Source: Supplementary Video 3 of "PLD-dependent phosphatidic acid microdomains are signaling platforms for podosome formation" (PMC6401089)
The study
The authors use drugs, fluorescent sensors and microscopy to ask what the enzymes phospholipase D1 (PLD1) and PLD2, which make the membrane lipid phosphatidic acid, do in podosomes of human dendritic cells. Podosomes are small adhesive structures, each with an actin-rich core surrounded by a ring of adaptor proteins and integrins.

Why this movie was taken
It is a live test of a PLD1 inhibitor on resting, adherent immature dendritic cells grown from human blood monocytes. The cell expresses LifeAct-GFP, which labels filamentous actin (shown in grey, brighter where there is more); podosome cores appear as bright dots. Single panel, confocal. The cell is filmed untreated (label NT) for about 6 min, then 5 µM PLD1 inhibitor is added (label PLD1inh. 5uM) and filming continues. One frame every 4.6 s according to the legend; printed clock 0 to 25 min. No scale bar is seen in the supplied frames.

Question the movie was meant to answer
What, if anything, happens to the cell's podosomes and its other actin after the PLD1 inhibitor is added?

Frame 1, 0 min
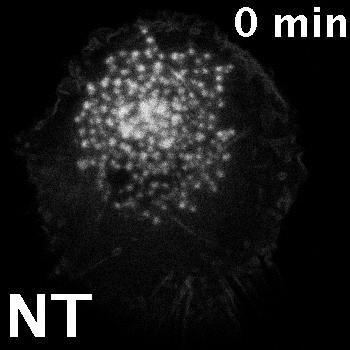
This untreated immature dendritic cell is spread and firmly adherent, and it has put most of its filamentous actin into podosomes: LifeAct-GFP marks well over a hundred cores, packed into one off-centre cluster on the cell's underside. From other work, each core is a column of branched actin built by WASP and Arp2/3. Actomyosin cables tie it to neighbouring cores and to a surrounding ring of integrins and adaptors such as vinculin and talin, which this label does not show. Cores normally assemble and dissolve over minutes, so a stable cluster reflects balanced turnover, and the cell uses it to grip, probe and degrade matrix.

The cores are discrete at the cluster's margin but merge in its middle, where podosomes are probably denser or overlain by other actin. Outside the cluster, actin is sparse: faint ruffles along much of the periphery, a few thin filaments, and weak bundles fanning out at one edge, perhaps retraction or adhesion fibres.

The experiment asks whether this balance needs PLD1, which cleaves phosphatidylcholine to phosphatidic acid. That lipid can stimulate PIP2 synthesis and so might support WASP-driven actin assembly. If so, inhibition should make cores fade without replacement; the untreated minutes will show their normal turnover.

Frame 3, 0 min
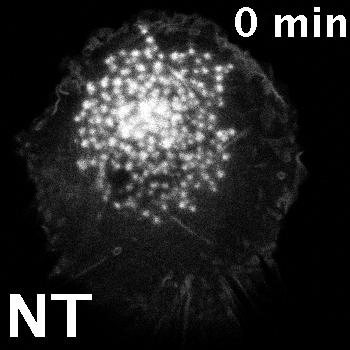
The untreated cell holds its podosome array in place over these roughly 9 seconds: the cores at the cluster margin can be matched one for one, including the short chain reaching toward the cell edge, and none clearly forms or dissolves. That fits cores whose actin column persists for minutes even though, from other work, the filaments inside are renewed faster. It is a weak test, because each displayed frame is a running average of about five exposures (some 23 seconds), which would hide quicker changes.

LifeAct-GFP brightens in the cores, cytoplasm, ruffles and thin fibres together by about 60–75%. This is no burst of actin assembly: that average is still filling at the start of the recording and would itself give a rise of two thirds. Core loss after the drug should therefore be judged by number and by contrast with the surrounding cytoplasm.

Outside the cluster, the cortex is livelier. Near the fanned bundles, a faint streak of actin becomes a small hook, perhaps a membrane fold curling over. A small actin ring at the end of a thin fibre persists, possibly actin around a vesicle.

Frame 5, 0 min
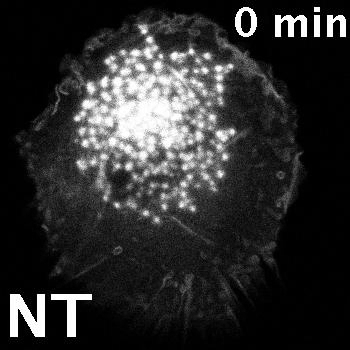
The untreated cell keeps reshaping its margin while its podosomes stay put. Over about 9 seconds, the short actin hook at the edge nearest the small actin ring lengthens into a continuous, nearly straight strand along the border. This is probably a ruffle or membrane fold drawing out along the edge, driven by fast actin assembly beneath the membrane, although a fold tilting into the focal plane would look similar. A faint strand also becomes clearer beside the curled actin near the fanned bundles.

The podosome cores at the cluster margin can still be matched one for one, so none has clearly formed or dissolved. Membrane ruffling and podosome turnover are therefore running on different timescales in the same cell, and the drug could affect one without the other. LifeAct-GFP again brightens in cores and cytoplasm alike, which supports a focus or detection drift; the cluster centre is now too saturated to follow single cores.

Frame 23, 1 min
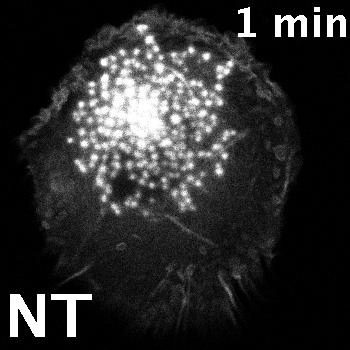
The untreated cell is now turning over its podosomes while keeping the array as a whole, which gives the first view of the baseline against which the drug must be judged. Over roughly 80 seconds, the outermost core at the cluster's tip near the thin straight fibre fades out and its neighbour dims, while a core appears beyond the opposite flank. Beside the dark core-free gap, a diffuse actin streak gives way to a row of discrete cores, probably new podosomes assembling from it, though refocusing could contribute. The chain toward the cell edge persists. Local gain and loss with little net change suggest that branched-actin assembly and disassembly are roughly balanced. The saturated centre shrinks, but a focus shift could do this, so it is not evidence of core loss.

The cortex remodels faster: curled strands on one flank become a broad ruffled band, and several ring-like actin profiles line the opposite margin, perhaps ruffles closing into macropinosomes. A bundle in the fan also sharpens, possibly under contractile tension.

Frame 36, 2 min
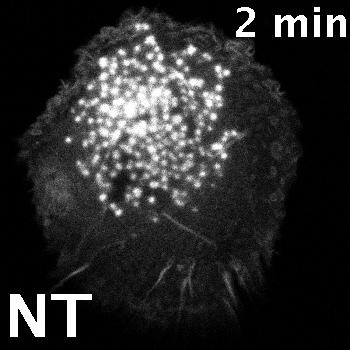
The untreated cell's array resolves into discrete cores in its middle without losing the podosomes themselves. The saturated centre breaks up progressively over about a minute, but the signal between cores falls by about 13% in the centre and by the same fraction at the margin, and the brightest cores are clipped at the display limit. The clearing is therefore more likely bleaching or a focus or detection drift than disassembly of a special layer of central actin; the small actin rings and raised ruffles also fade. Either way, the centre was packed with podosomes all along.

One place goes against the trend: beyond the dark gap, a diffuse patch of peripheral actin brightens by about a fifth, so cortical filaments are probably building up there or settling into focus.

Turnover continues at the edges: a clump of cores on the tip side thins out and dims, while two cores beside the dark gap brighten as the gap narrows. The chain toward the cell edge persists.

In the fan, several bundles become straighter and more distinct, perhaps maturing adhesion fibres under tension, or ventral fibres coming into focus. Loss of central haze is therefore part of the baseline and should not later be credited to the inhibitor.

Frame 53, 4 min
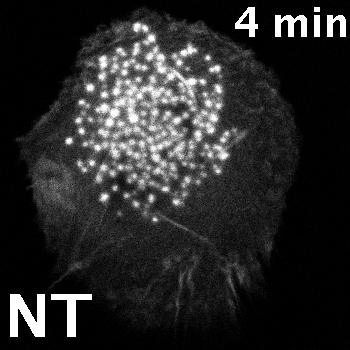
The untreated cell keeps its podosome array while redistributing actin within it, so the baseline already includes local core loss and replacement. The central haze keeps thinning over about 80 seconds and the middle now resolves into discrete cores, while marginal cores stay bright. At the tip, a pair of cores dims to one faint remnant as the neighbour beside the thin straight fibre brightens, and a core appears at the edge of the shrinking dark gap. A second core-poor gap opens inside the opposite flank, and a thin actin strand emerges beside it, perhaps a contractile cable pulling cores apart or a fibre unmasked as haze clears.

Outside, ruffles flatten and the small actin rings disappear, probably from less protrusion, though a lower focal plane would do the same. The straight fibre now extends to the fan, possibly coupling podosomes to peripheral adhesions under tension. One fan bundle breaks down into a diffuse patch while others persist, so these fibres also turn over within minutes without drug.

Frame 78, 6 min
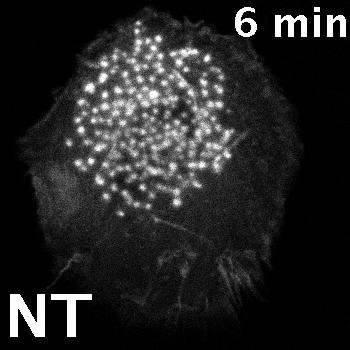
The untreated cell ends its baseline with the podosome array intact, while individual cores and the fibres around it keep turning over. At the tip, the core capping the thin straight fibre fades out over roughly a minute, and the faint remnant beside it brightens into a full core. The chain toward the cell edge is rebuilt: its bright outer cores give way to a line of smaller ones. On the opposite flank, a bright pair is replaced by an arc of cores around a small clear space. The core-poor gap beside the internal actin strand widens, then holds faint cores, probably early or dissolving podosomes.

The strand persists throughout, so it is more likely a stable cable than passing haze. Outside, the straight fibre loses its connection to the fan, and the thin lines from the tip toward the margin fade. The central fan bundles thin and fragment as those on one side spread into several parallel strands, perhaps reflecting redistributed tension. Individual core loss or fibre breakdown after the drug will therefore mean little unless replacement also fails.

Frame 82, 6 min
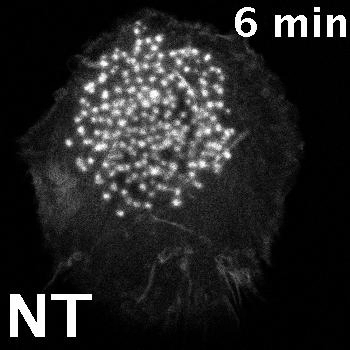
The untreated cell keeps its podosome array through these roughly 18 seconds, with most cores matching one for one, so the baseline is still near balance just before the drug. Actin content changes unevenly from core to core: the outermost core of the chain toward the cell edge dims, and so do a marginal core pair and a nearby core on the flank facing the diffuse peripheral patch, while their neighbours stay bright. That points to local loss of branched actin, although cores tilting slightly out of focus could contribute.

The internal strand's inner half gives way to separate cores as the core-poor gap beside it lengthens. It may be a cable shortening or breaking, so calling it stable now looks too strong.

The fibres near the fan remodel faster. A long curved strand steadily emerges from the central patch toward the cell edge, probably by bundling of cortical filaments or a membrane fold coming into focus, while the neighbouring bundle's inner end becomes knotted and diffuse.

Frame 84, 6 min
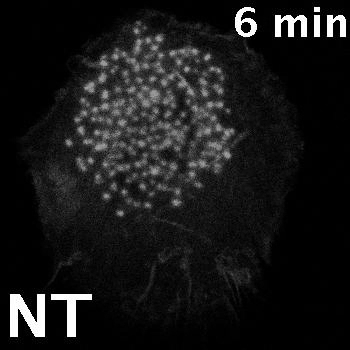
The untreated cell keeps its podosome array unchanged over these roughly 9 seconds: its cores can be matched one for one, including the chain toward the cell edge, the arc around the small clear space and the isolated cores at the tip. The internal strand and the core-poor gap beside it also persist.

LifeAct-GFP drops by about 40% in cores, cytoplasm, fan bundles and ruffles together, in two equal steps. That is what a five-exposure running average does when it takes in two blank exposures, presumably from a pause to add the drug, so it is neither podosome dissolution nor loss of focus. Dissolving cores would lose contrast against the cytoplasm as their filaments were released, and would be unlikely to fade in step with every other actin structure.

The cell thus reaches the drug addition with its full array and no evidence that its actin has fallen. The test remains whether cores disappear without replacement.

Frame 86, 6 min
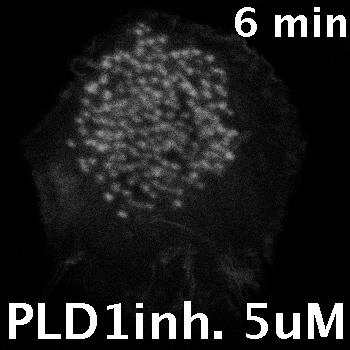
The PLD1 inhibitor has just been added, and the cell still carries its whole podosome array. The isolated tip cores, the chain toward the cell edge and the marginal pairs all match, displaced together by a fraction of the spacing between cores, as if the dish moved. The cores look smeared and merge in the middle because exposures from before and after this displacement are averaged in one frame, so the smearing says nothing about their actin. Within seconds, the inhibitor has had little time to enter the cell, block PLD1 and let existing phosphatidic acid be used up.

The thin fibres in and beside the fan fade almost to background, while the curled actin on one flank persists. Faint, displaced structures would be lost first in such an average, so adhesion fibres need not have dissolved. This moment therefore tells us only that the array is still in place as treatment starts.

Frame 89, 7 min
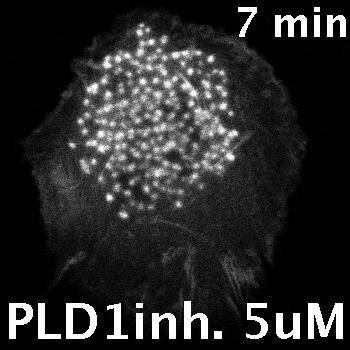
The cell still has its full podosome array about a quarter of a minute into PLD1 inhibitor treatment: about 280 cores, as many as before the drug. Over roughly 14 seconds, the smeared centre resolves into discrete cores at the same positions, and the tip cores, the chain toward the cell edge and the core-free gaps all match. LifeAct-GFP returns in cores, cytoplasm, ruffles and fan fibres together to about its level before the addition, as the blank exposures leave the running average. So neither podosome dissolution nor a drug-induced burst of actin assembly has occurred.

The fan bundles return in their old places, confirming that they had not dissolved. The internal strand also sharpens, and a short fibre extends outward from the cluster's flank, an existing cable coming back into view. Near it, one patch stays hazy while neighbouring cores are crisp. This may be crowded, weak or disassembling podosomes, but it was already there in the smeared frame, so it cannot yet be credited to PLD1 inhibition.

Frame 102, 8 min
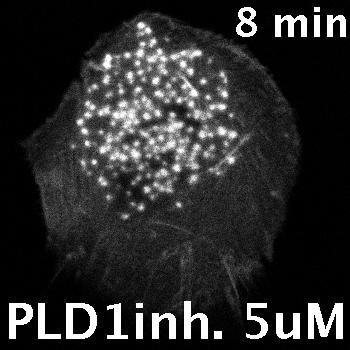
Within about a minute of further PLD1 inhibitor exposure, the cell begins to open clefts in its podosome array, although the number of cores does not fall (about 280 at both ends). A core-poor gap beside the internal strand widens steadily into an irregular cleft, bordered by a dense row of cores. The hazy patch next to it breaks up into fewer discrete cores, and an older gap nearby partly refills. Several marginal cores fade, including the isolated one facing the diffuse peripheral patch and two at the tip, while neighbours stay bright. That argues against simple defocus and for local loss of branched actin, balanced by gains elsewhere. Gaps also opened without drug, so this could be an early effect of lower phosphatidic acid or continued normal turnover.

Outside the array, diffuse LifeAct-GFP rises by roughly 40% on the flank bearing the long fibre and by about 20% on the opposite one, as peripheral ruffles flatten into a smoother edge. The cell is probably building more cortical actin or settling flatter on the substrate. The internal strand and the flank fibre sharpen, the latter also lengthening, perhaps because actomyosin cables are tightening or becoming unmasked, while some fan bundles thin.

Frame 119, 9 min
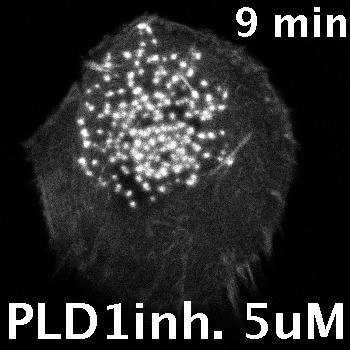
The cell is now concentrating actin in one patch of its podosome array, while the number of cores stays about where it was before the drug. Below the cleft, the patch brightens by about a quarter and ends in a nearly straight row of cores. It holds no more cores than before, and those that can be followed keep their spacing to within 1–2%. Its cores and the actin between them are therefore probably gaining filaments, rather than being drawn together by actomyosin cables. From other work, podosome components are continually redistributed through such clusters along myosin-bearing filaments (PMC5062568). The hazy group beside the patch thins into fewer, separate cores, and several outlying cores at the tip vanish.

Branched-actin assembly has thus not collapsed nearly three minutes into PLD1 inhibition. Lower phosphatidic acid may be shifting the balance, but normal remodelling is not excluded.

Diffuse actin outside the array keeps rising on the flank bearing the long fibre, by about a fifth. The curved strand and central fan bundles fade as short spikes sharpen at the neighbouring edge. That margin draws in slightly, perhaps leaving retraction fibres under tension.

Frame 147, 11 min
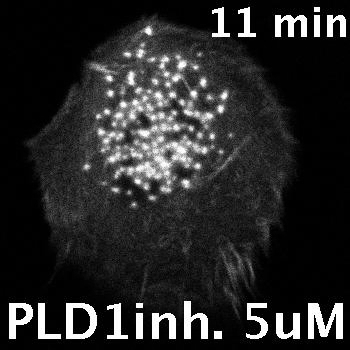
The cell is now shrinking its podosome array from the edges, and replacement there no longer keeps pace: the number of cores falls by about a tenth, the first clear net loss of the recording. On the flank opposite the long flank fibre, the marginal row of cores thins over about a minute into a faint curved streak, then fades to one isolated core. The boundary of the array is left well inside its former line. The chain toward the cell edge also thins, and the core on the flank fibre dissolves while the fibre persists, so that fibre does not need its podosome.

The remaining cores stay bright, so branched actin is being lost locally rather than everywhere. Surviving cores move inward only slightly, so the retreat is mainly disassembly at the rim and not contraction of the array. About five minutes into PLD1 inhibition, this exceeds the balanced baseline and fits lower phosphatidic acid weakening core support, although spontaneous retraction remains possible.

The bright patch keeps its actin, but its straight border breaks up into scattered gaps. The spikes at the nearby cell margin extend inward as thicker, curved bundles, perhaps contractile fibres taking up tension.

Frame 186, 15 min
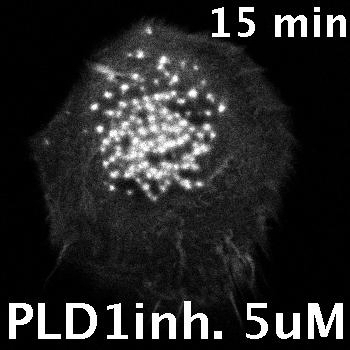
About eight minutes into PLD1 inhibition, the cell keeps shrinking its podosome array by losing scattered outer cores, while the interior stays packed; the number of cores falls by about another tenth. The isolated core left on the retreating flank dissolves, and the core nearest the cell edge dims. Late in the interval, several cores on the side toward that edge fade almost together as a neighbouring cleft widens. Inside, some cores line up in short rows and partly merge, and those at the opposite end form a V-shaped chain.

Cores that can be followed move together by no more than about 1% in area, and their spacing does not tighten. The array therefore gets smaller because poorly supported rim cores disassemble, rather than because actomyosin links haul the survivors inward. Persistently bright cores show that branched-actin assembly continues. Remaining phosphatidic acid, perhaps from PLD2, may sustain it, but the movie cannot test this.

The flank fibre shortens and fades, and the internal strand disappears. Fan bundles thin and rearrange while a long, wavy fibre appears beside them, so peripheral actin is being redistributed rather than simply lost.

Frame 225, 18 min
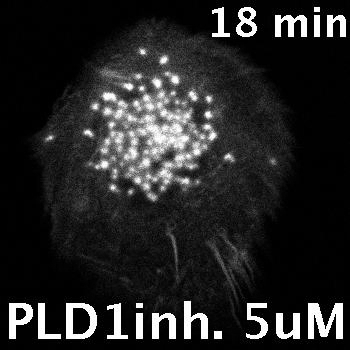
About 11 minutes into PLD1 inhibition, the cell still assembles new actin foci, but several now arise outside the main array. Two faint dots on one flank grow into bright spots. On the opposite side, another forms at the outer end of the thin fibre, and a weaker one appears near the margin. They persist for about a minute or more, so they are probably new podosomes, although their irregular shapes also fit small adhesion or vesicle-associated actin patches. My earlier note that replacement was failing was too broad: new sites still form, but away from the cores being lost and too few to offset them, as the total falls by about a further seventh.

The core nearest the cell edge, which had dimmed earlier, dissolves late, and several scattered cores on that side also disappear, leaving two bright isolated cores behind as the array's border withdraws. Inside, the cleft narrows and cores blur together, so the array shows no general collapse.

The wavy fibre and fan bundles become straighter, probably as myosin tension rises, while the outlying retraction fibre disappears.

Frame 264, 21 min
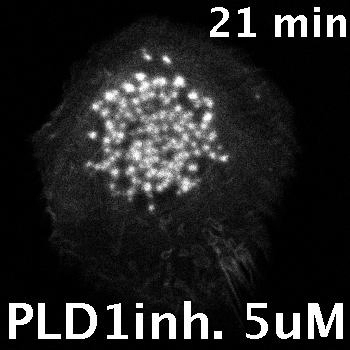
About 14 minutes into PLD1 inhibition, the cell keeps its array by selective turnover, and its net loss of cores slows. Of the four outlying actin foci that arose earlier, the weak one near the margin disappears first and the focus farthest out on the opposite flank fades late. The two nearer the array survive. One becomes linked to it by a chain of small cores beginning about a minute in, probably new podosomes assembling beside existing ones. Another core emerges beyond the end facing the retraction fibres, perhaps newly built or pushed outward. New podosomes therefore still form at the array's border, not only in isolated sites.

Inside, the crowded centre dims by about a fifth and its cores separate. Meanwhile rim cores enlarge or merge on the side facing the cell edge, where two isolated cores remain from the array's former extent. That uneven change suggests actin redistribution more than bleaching, though focus may contribute.

The single straight fibre breaks into fragments and the fan bundles become fainter and tangled, probably as tension or adhesion is lost. Peripheral cables are thus failing while branched-actin cores persist.

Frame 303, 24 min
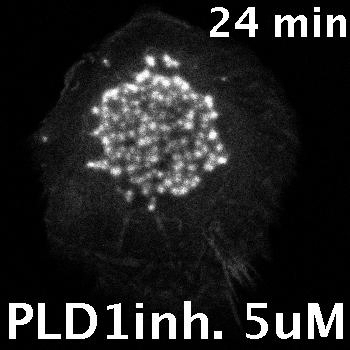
Nearly 18 minutes into PLD1 inhibition, the cell redistributes podosome actin toward the array's border rather than dissolving the array. On the side facing the two isolated cores toward the cell edge, separate rim cores enlarge and gradually merge into a nearly continuous arc, while interior cores dim by about a sixth but remain. The two isolated cores, left behind when the array withdrew, also brighten and thicken, one into a short doublet. Growing cores or tighter packing by actomyosin links could produce this, and their opposite trend to the interior argues against simple bleaching. The isolated core on one flank stretches into a short streak joined to the array, then shrinks. Cores thin out near the retraction-fibre end, so turnover remains local.

Late on, small actin foci appear near the cell margin, perhaps new podosomes or vesicle patches, as a nearby edge curls into a ruffle. Two straight fibres now run from the array toward the retraction side, and the tangled fan partly straightens. My earlier reading that peripheral cables were failing was therefore too strong: they are remodelling, and actin assembly persists despite the inhibitor.

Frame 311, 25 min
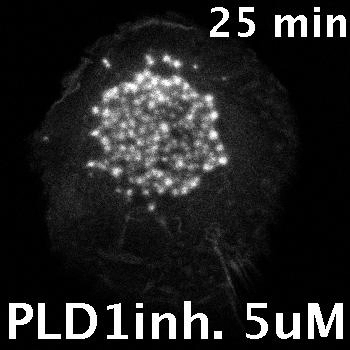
About 18 minutes into PLD1 inhibition, the cell still builds and remodels podosomes, and its array remains in place at the end of the movie with about a third fewer cores than before the drug. Over roughly 40 seconds, the focus nearest the ruffling margin lengthens, the existing doublet separates into two spots, and a small new focus appears beside it. Splitting or adjacent assembly of branched actin could explain the doublet. Inside, one core steadily brightens beside a growing core-poor gap, while a neighbouring clump thins into a strand. The rim resolves into more separate cores, so its near-continuous arc was transient.

At the margin, the curled ruffle flattens along the edge and another actin ridge sharpens. One fan bundle persists as those beside it fade.

The inhibitor therefore did not abolish podosomes in this cell. The array retreated and rearranged, but remaining phosphatidic acid, PLD2 activity or incomplete inhibition could sustain it. Without a vehicle-treated cell, the partial loss cannot be assigned firmly to PLD1.

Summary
This immature dendritic cell concentrates its filamentous actin in one off-centre podosome array of roughly 280 cores. From other work, each core is branched actin built by Arp2/3, and filaments carrying myosin IIA link it to its neighbours (PMC5062568). Array size therefore depends on core assembly, core loss and tension between cores.

Untreated (0–6 min), the cell held the array in place while single cores, fan bundles and ruffles turned over. Central haze cleared, but signal also fell at the margin, so focus, detection or bleaching probably contributed. The dimming and smearing around drug addition came from averaging blank and displaced exposures; the array was intact throughout.

With the PLD1 inhibitor, clefts opened at 8–9 min, one patch brightened and ruffles flattened as diffuse cortical actin rose, but core number did not fall. From about 10 min, rim cores were lost faster than replaced: about 260 cores remained at 11 min, 240 at 15 min and 205 at 18 min, then the loss slowed. New foci arose outside the array at about 14–17 min. By 25 min, about 190 cores remained, bright at the rim and dimmer inside. Fan fibres kept remodelling, and fewer were visible at the end.

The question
After PLD1 inhibitor addition, this cell keeps its podosomes but loses about a third of them from the array's margins. The 4, 15 and 25 min frames show this best. New cores and foci still form, so actin assembly is not abolished. Peripheral ruffles and fan bundles change too, but they also did so untreated.

The movie answers the question partly. It rules out rapid, complete podosome loss in this cell within about 18 minutes. In the paper's companion movie, by contrast, a cell given the PLD2 inhibitor loses almost all its bright cores within about five minutes, so this type of recording can show such a loss. The partial loss here cannot be assigned to PLD1: a cell in the t-butanol control movie also lost about a quarter of its cores over some 15 minutes. There is also only one cell, a short baseline, no vehicle control for this inhibitor and no phosphatidic acid readout.

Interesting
1. Late in treatment (about 18–25 min), rim cores brighten as interior ones dim by about a third. Border podosomes may recruit more branched actin or bear different tension. I am fairly sure of the pattern but unsure of its cause, since tilt or focus could contribute. Z-stacks with an Arp2/3 or vinculin marker, compared with vehicle, would test this.

2. Isolated actin foci have two origins. Some appear anew on the flanks at about 14–17 min; two toward the cell edge are old cores left behind as the array withdrew, and one of these becomes a doublet by 24–25 min. The doublet could be a podosome splitting or two assembling side by side; the new foci could be podosomes or vesicle-associated actin. I am confident that they form but unsure of their identity. Imaging vinculin rings together with a membrane marker, and faster super-resolution tracking, would separate these options.

3. The array shrinks by losing rim cores rather than by pulling together. Cores that can be followed keep their spacing, with inward movement of at most about 3% in area per two to three minutes, while the array's area falls by well over a third. I am moderately confident, since only about a third of cores can be followed through each interval. Why rim cores are less stable is unknown. Imaging integrins or vinculin in the rings of rim and interior cores before they dissolve, with and without a ROCK inhibitor, would test whether weaker adhesion or altered tension makes them vulnerable.

